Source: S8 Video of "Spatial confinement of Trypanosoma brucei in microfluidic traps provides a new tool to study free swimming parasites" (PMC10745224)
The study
The authors make chips containing arrays of microfabricated traps of different shapes and heights, load live, motile procyclic-form (insect-stage) T. brucei by hand, and film how the parasites behave in and around the traps. There is no continuous flow after loading.

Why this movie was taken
It belongs to a set of movies of groups of parasites at V-shaped traps. It is a single bright-field view, with no fluorescent marker. The large outlined V is the trap structure; the space between its two arms, open to the left here, is the inside of the trap, and the inner angle is its corner. This is probably the long-arm design (arms 78 µm, angle 44°, chip height probably 6 µm) and the unmodified parental line 2913, but the caption does not say. The printed clock runs from 00:00 to 01:50 over 23 frames; its units are not stated (if minutes:seconds, about 5 s per frame). No scale bar.

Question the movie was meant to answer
Where are the parasites relative to the trap, inside or outside it, and how do their positions change over time?

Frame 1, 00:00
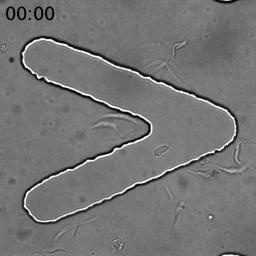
Procyclic *T. brucei*, the tsetse-stage parasite, is an elongated cell held in shape by a corset of microtubules under its membrane. Its single flagellum is attached along most of the body. From other work, dynein-driven bends usually run from the flagellar tip toward the base, pulling the cell tip-first while the body twists; reversed beats help it reorient. In the fly, trypanosomes swim through confined spaces and meet surfaces and one another. The trap mimics only the geometry: with no continuous flow, lasting displacement should come mainly from the cells' own swimming, although residual drift is possible. The experiment asks whether the converging walls retain parasites or whether they can turn and leave.

At the start, parasites are on both sides of the wall. At least two slender, curved cells lie in the inner corner, one bending along the upper arm, so the trap is already occupied. More lie outside: an overlapping group against the upper arm, several around the outer apex, and others below the lower arm. Overlapping bodies could be adhering, dividing or merely crossing, and one frame cannot show which cells are swimming. The small oval within the V's solid outline is probably a device defect, not a trapped parasite.

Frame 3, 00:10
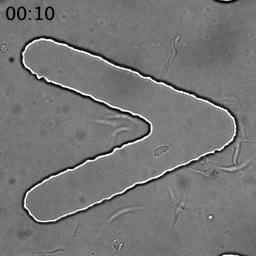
The parasites are now visibly moving themselves: debris and the trap's surroundings stay put while individual cells shift and bend, which argues against drift. Inside the V, the occupants remain in the corner but change posture. One slender cell lies along the upper wall, a second extends from the corner toward the opening, and a third profile, present since 00:05, curves against the lower arm. Because all three appear side by side in two successive steps, a third occupant is now likely, although one strongly bent cell could supply two of them. Their flagella are probably still beating and turning them, without carrying them out over this interval.

Outside, the overlapping group at the upper arm had already broken up by 00:05, leaving one elongated cell, so most of those parasites were crossing rather than adhering. A faint curved cell now follows the outer shoulder of the apex and may be one of them. Another appears to progress along the outside of the lower arm toward the apex. By contrast, cells below the apex and lower arm mainly flex in place, perhaps because they are attached to a surface or entangled with one another.

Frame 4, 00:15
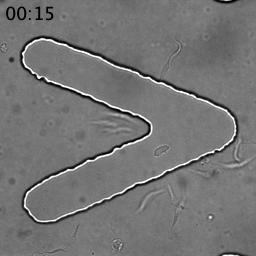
The clearest swimmer is the parasite outside the lower arm. It has advanced toward the apex by more than half its body length, bending more strongly as it nears the relatively stationary cells there. This supports the progress suggested at 00:10. A beating flagellum pulling it tip-first would explain the movement, although the tip cannot be identified here.

Inside, the parasites remain in the corner but have rearranged: the cell curved against the lower arm has probably straightened and swung away from it, so the slender profiles now lie roughly parallel, pointing between corner and opening. Contact with that wall was therefore probably reversible. Three profiles suggest a third occupant, but an undulating or overlapping cell could give the same view.

Other outside cells beat without travelling: the one above the upper arm hooks its far end while its near end stays by the wall, and those beneath the apex only flex. The faint cell at the apex shoulder is no longer visible; it may have swum away or left focus.

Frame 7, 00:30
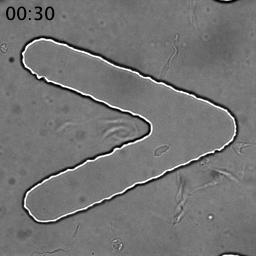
Swimming now redistributes the parasites inside the trap: one slender profile lies nearer the opening, about half a body length beyond the edge of the corner group. A faint thread runs back from it toward the cells by the upper wall, so it is probably an occupant moving outward, perhaps trailing its thin end. It appears only at 00:30, so a newcomer cannot be excluded; either way it is still between the arms. In the corner, the cells splay toward both walls, draw together, and one then curls strongly. Flagellar bending can flex the microtubule corset this far, and curling may help a cell turn where walls block its path. In the fly gut, procyclic cells in tight spaces were seen to halt and reverse their beat before taking a new path (PMC5570225); beat direction cannot be resolved here.

Outside, the lower-arm swimmer has left its former position by 00:20, but crossings hide where it went. The cells beneath the apex, which only flexed until 00:15, now arch, loop and swing into new positions. Others stay put: the upper-arm cell unhooks and straightens with its near end still at the wall, and the lower cluster twists around nearly the same spot. Both suggest tethering by adhesion or entanglement, with beating continuing.

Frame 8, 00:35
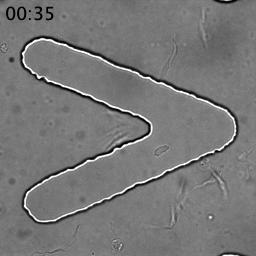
The trapped parasites have uncurled and now lie nearly parallel, slanting along the lower arm between corner and opening. The tight curl at 00:30 was therefore a brief bend, and it did not carry those cells out. The cell nearer the opening has left its previous position. It may have exited or rejoined the corner group, where several profiles overlap, so escape is not established. A fainter streak by the upper arm could be another occupant.

Outside, one cell below the apex swings steeply downward while its end nearer the wall barely moves, which strengthens the case that it is held at one end and pivoted by its flagellum. In the lower cluster, the lowest cell also swings, and a thin process extends sideways from it, probably its tapered anterior end with the flagellar tip. The upper-arm cell still keeps its near end at the wall. Farther above the trap, a slender parasite is now clear where only faint profiles lay nearby; it may have swum in or come into focus.

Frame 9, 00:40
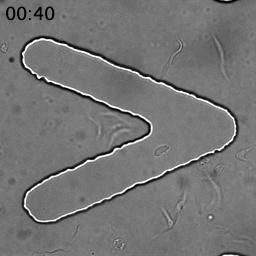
The parasites inside the trap spread apart again, with none clearly leaving. A slender, curved cell lies across the space on the opening side of the corner group, while at least one other arches up from the lower arm and fainter curved profiles lie near the upper arm. Three or more occupants now look likely. The outer cell may be the one lost from view at 00:35, which would favour rejoining the group over escape, but re-entry is possible. So far these cells bend and reorient more than they travel.

Outside, the slender parasite above the trap has probably moved most of a body length toward the apex, roughly along its own axis, as expected for flagellum-driven swimming. The upper-arm cell hooks its far end again while its near end stays by the wall, so its beating still yields no net travel. In the lower cluster, the lowest cell's body and thin process both swing about their junction, suggesting restraint there. Beneath the apex, the downward-swung cell now curves into an arc.

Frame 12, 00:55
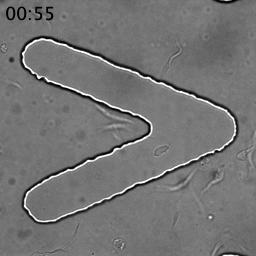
One parasite now escapes the trap under its own power. The curved cell nearest the opening at 00:40 straightens and moves outward beneath the upper arm. By 00:55 a matching slender cell lies just beyond that arm's tip, having covered more ground with each step. Stationary debris argues against drift, so sustained beating probably drove it. Which end leads cannot be seen: it may have turned and swum out tip-first, or backed out by reversing its beat, as trypanosomes do in narrow spaces in other work (PMC5570225, PMC3499580). At least two cells stay in the corner, one lying along the upper wall and one arched below it across a shorter profile that may be a third, so retention so far differs between individuals.

Outside, the slender swimmer above the trap passes the apex along a fairly smooth path and now overlaps the cell there. The lower cluster has largely dispersed, so the tethering I proposed was at most temporary for most of its cells; a cell moving away toward the next structure may have come from it, but crossings obscure its identity. Only a small, tapered profile remains, in the place it has held since the start, perhaps an attached cell end or remains. A curved cell now lies beside the lower arm, while the upper-arm cell still beats without travelling.

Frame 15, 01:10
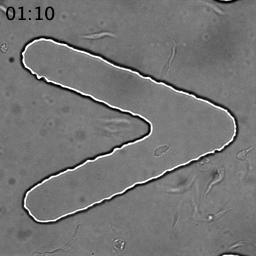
Swimming and retention now coexist: the remaining trap occupants keep beating without leaving. In the corner, one cell still arches across a shorter profile at 01:00 while another lies against the upper wall. By 01:10 the cells have drawn away from that wall and lie nearly parallel to the trap's axis. This alignment could help them swim out, but they make no clear outward progress. The escaped cell is gone from beyond the upper arm's tip and does not reappear inside, supporting a real exit.

Outside, a cell appears above that tip at 01:00 and advances along the arm toward the apex. It is more likely a newcomer than the escapee rounding the tip, because a faint profile already lay above the tip at 00:55 while the escapee was still below it. Its steady progress along its long axis fits sustained flagellum-driven swimming. The cell overlapping the apex parasite, probably the earlier swimmer, separates and travels below the apex, so their contact was temporary. In contrast, the upper-arm cell changes posture with its near end still at the wall, and the curved cell beside the lower arm barely travels, suggesting both are still restrained.

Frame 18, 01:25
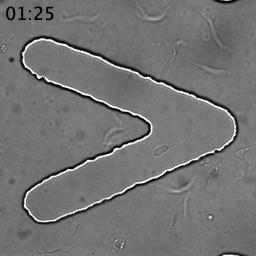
Directional swimming now carries one parasite past a neighbour, while the trapped cells reorient without escaping. The swimmer outside the upper arm covers roughly a body length per printed step, crosses the wall-associated cell at 01:20 and continues toward the apex by 01:25. That neighbour hooks its far end but stays by the wall, so the encounter neither stops the swimmer nor dislodges the other cell. Tip-first beating probably sustains the swimmer's progress, while restraint turns the other's beating into bending.

In the corner, the aligned occupants arch toward the lower arm by 01:15 and remain curved there. A faint profile near the upper wall at 01:25 may be a third cell. Alignment with the opening was therefore not enough for exit.

Below the trap, a curved cell probably swims away and is lost from view by 01:25. The cell beside the lower arm flexes in place as a neighbour briefly crosses it. Several slender parasites now occupy the space above the trap, at least some newly arrived or newly in focus.

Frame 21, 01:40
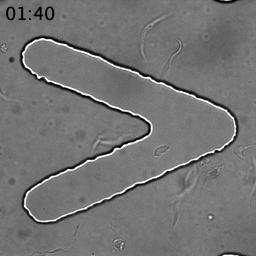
The trapped parasites now edge toward the opening along the lower arm without leaving. Their profiles spread and blur at 01:30, loop at 01:35, and by 01:40 two meet at a sharp angle about a quarter of a body length farther out. These could be two crossing cells or one strongly bent cell. Flagellar beating probably drives the shift, while the wall and neighbours may keep deflecting it. The faint profile by the upper wall has disappeared, so a third occupant remains unproven.

Outside, a slender swimmer rounds the apex and continues below it by 01:40, so a convex wall does not hold it. The upper-arm cell straightens, then hooks again with its near end still at the wall; another parasite now curves beside it. The cell beside the lower arm swings about its apex-side end, supporting restraint there, and a second profile overlaps it. A faint cell lies beyond the opening at 01:40, but has not entered.

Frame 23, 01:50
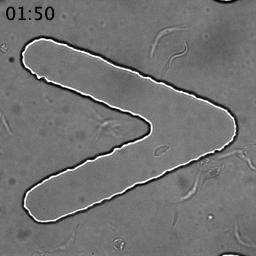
The trapped parasites keep turning, but their outward shift at 01:40 does not become an escape. At 01:45 one straightens and spans steeply from the lower arm to mid-gap, while another profile stretches back toward the corner. By 01:50 faint, crossing profiles converge between the arms, clear of the lower wall and no closer to the opening. Wall contact was therefore reversible again; continued beating probably reorients the cells faster than it carries them out. At least two remain, possibly three.

Outside, the faint cell beyond the opening moves partway across it, staying outside the arm tips and not entering. Two slender cells lie near and below the apex at 01:45; either could be the swimmer that rounded it. By 01:50 one is farther below, while a bent or double profile curves from the apex along the outer lower arm. The hooked upper-arm cell still keeps its near end by the wall, while its neighbour swings and bends, shifting only slightly. At the lower arm, the overlap resolves into one curved cell that stays put, consistent with restraint.

By the end, one parasite has probably left the V, no entry has been clearly seen, and others have stayed in the corner throughout: the trap does not seal cells in, but how strongly it holds them is not measured here.

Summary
Procyclic *T. brucei* moves by beating a flagellum attached along its elongated, microtubule-stiffened body. From other work, this usually pulls the cell tip-first (PMC9536576); beats are too fast to resolve here. Debris stays put while cells move independently, so swimming explains the displacement better than drift. The clock is probably minutes:seconds, about 110 s in all: a companion movie described as 22 s long runs to 00:22 on the same style of clock.

At 00:00, at least two parasites occupy the inner corner, probably three by 00:05, and others lie outside. One occupant curls strongly at 00:30; the group straightens by 00:35 and spreads at 00:40. One then swims out beneath the upper arm, passing its tip by 00:55. The others keep bending, touching and leaving the walls; a small outward shift at 01:40 stalls, and at least two profiles remain at 01:50. Walls and neighbours probably deflect them repeatedly.

Outside, free swimmers cross neighbours and round the apex (00:45–01:40). The upper-arm cell bends throughout without leaving, probably because one end is restrained. The lower cluster largely disperses by 00:55, leaving a small profile that never moves.

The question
Partly answered. Parasites are inside and outside throughout. At least two occupy the corner at 00:00, probably three or more at 00:40, and at least two at 01:50. One probable exit occurs between 00:40 and 00:55; its absence inside at 01:10 supports this. No entry is clearly seen: the cell beyond the opening at 01:40–01:50 moves only partway across it. The clearest long-distance swimmers are outside, but several outside cells stay put.

Overlap, focus changes and the interval between frames prevent exact counts and continuous identities. Persistent occupancy suggests retention, and two companion movies of similar traps also show corner groups over more than seven minutes of printed clock. Without an open-area comparison, neither establishes how much the corner delays exit.

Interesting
1. The upper-arm cell bends from 00:00 to 01:50 with its near end at one spot. This could be adhesion or snagging at one pole. Companion movies also show cells that bend beside outer walls with one end in place. I am fairly confident of restraint, but not of its cause or which pole is held. Labelling the flagellar tip and kinetoplast, and comparing wall coatings, would test this.

2. The trapped cells bend strongly and reorient repeatedly, yet mostly fail to leave. In the fly, confined trypanosomes halt, reverse their beat or turn sharply to get out (PMC5570225), so the one exit could have been forward or backward swimming. Neighbours may obstruct the rest. The reorientation is clear; the cause is speculative. High-speed imaging of single and grouped cells, in traps and open areas, would separate these effects.

3. One swimmer passes the upper-arm cell at 01:20–01:25 without stopping, and a swimmer rounds the apex by 01:40. Brief contacts and convex walls may therefore retain cells poorly. The passages are reasonably clear, but continuous identity is only probable. Faster tracking across walls of different curvature and at different cell densities could measure contact times and turning angles.

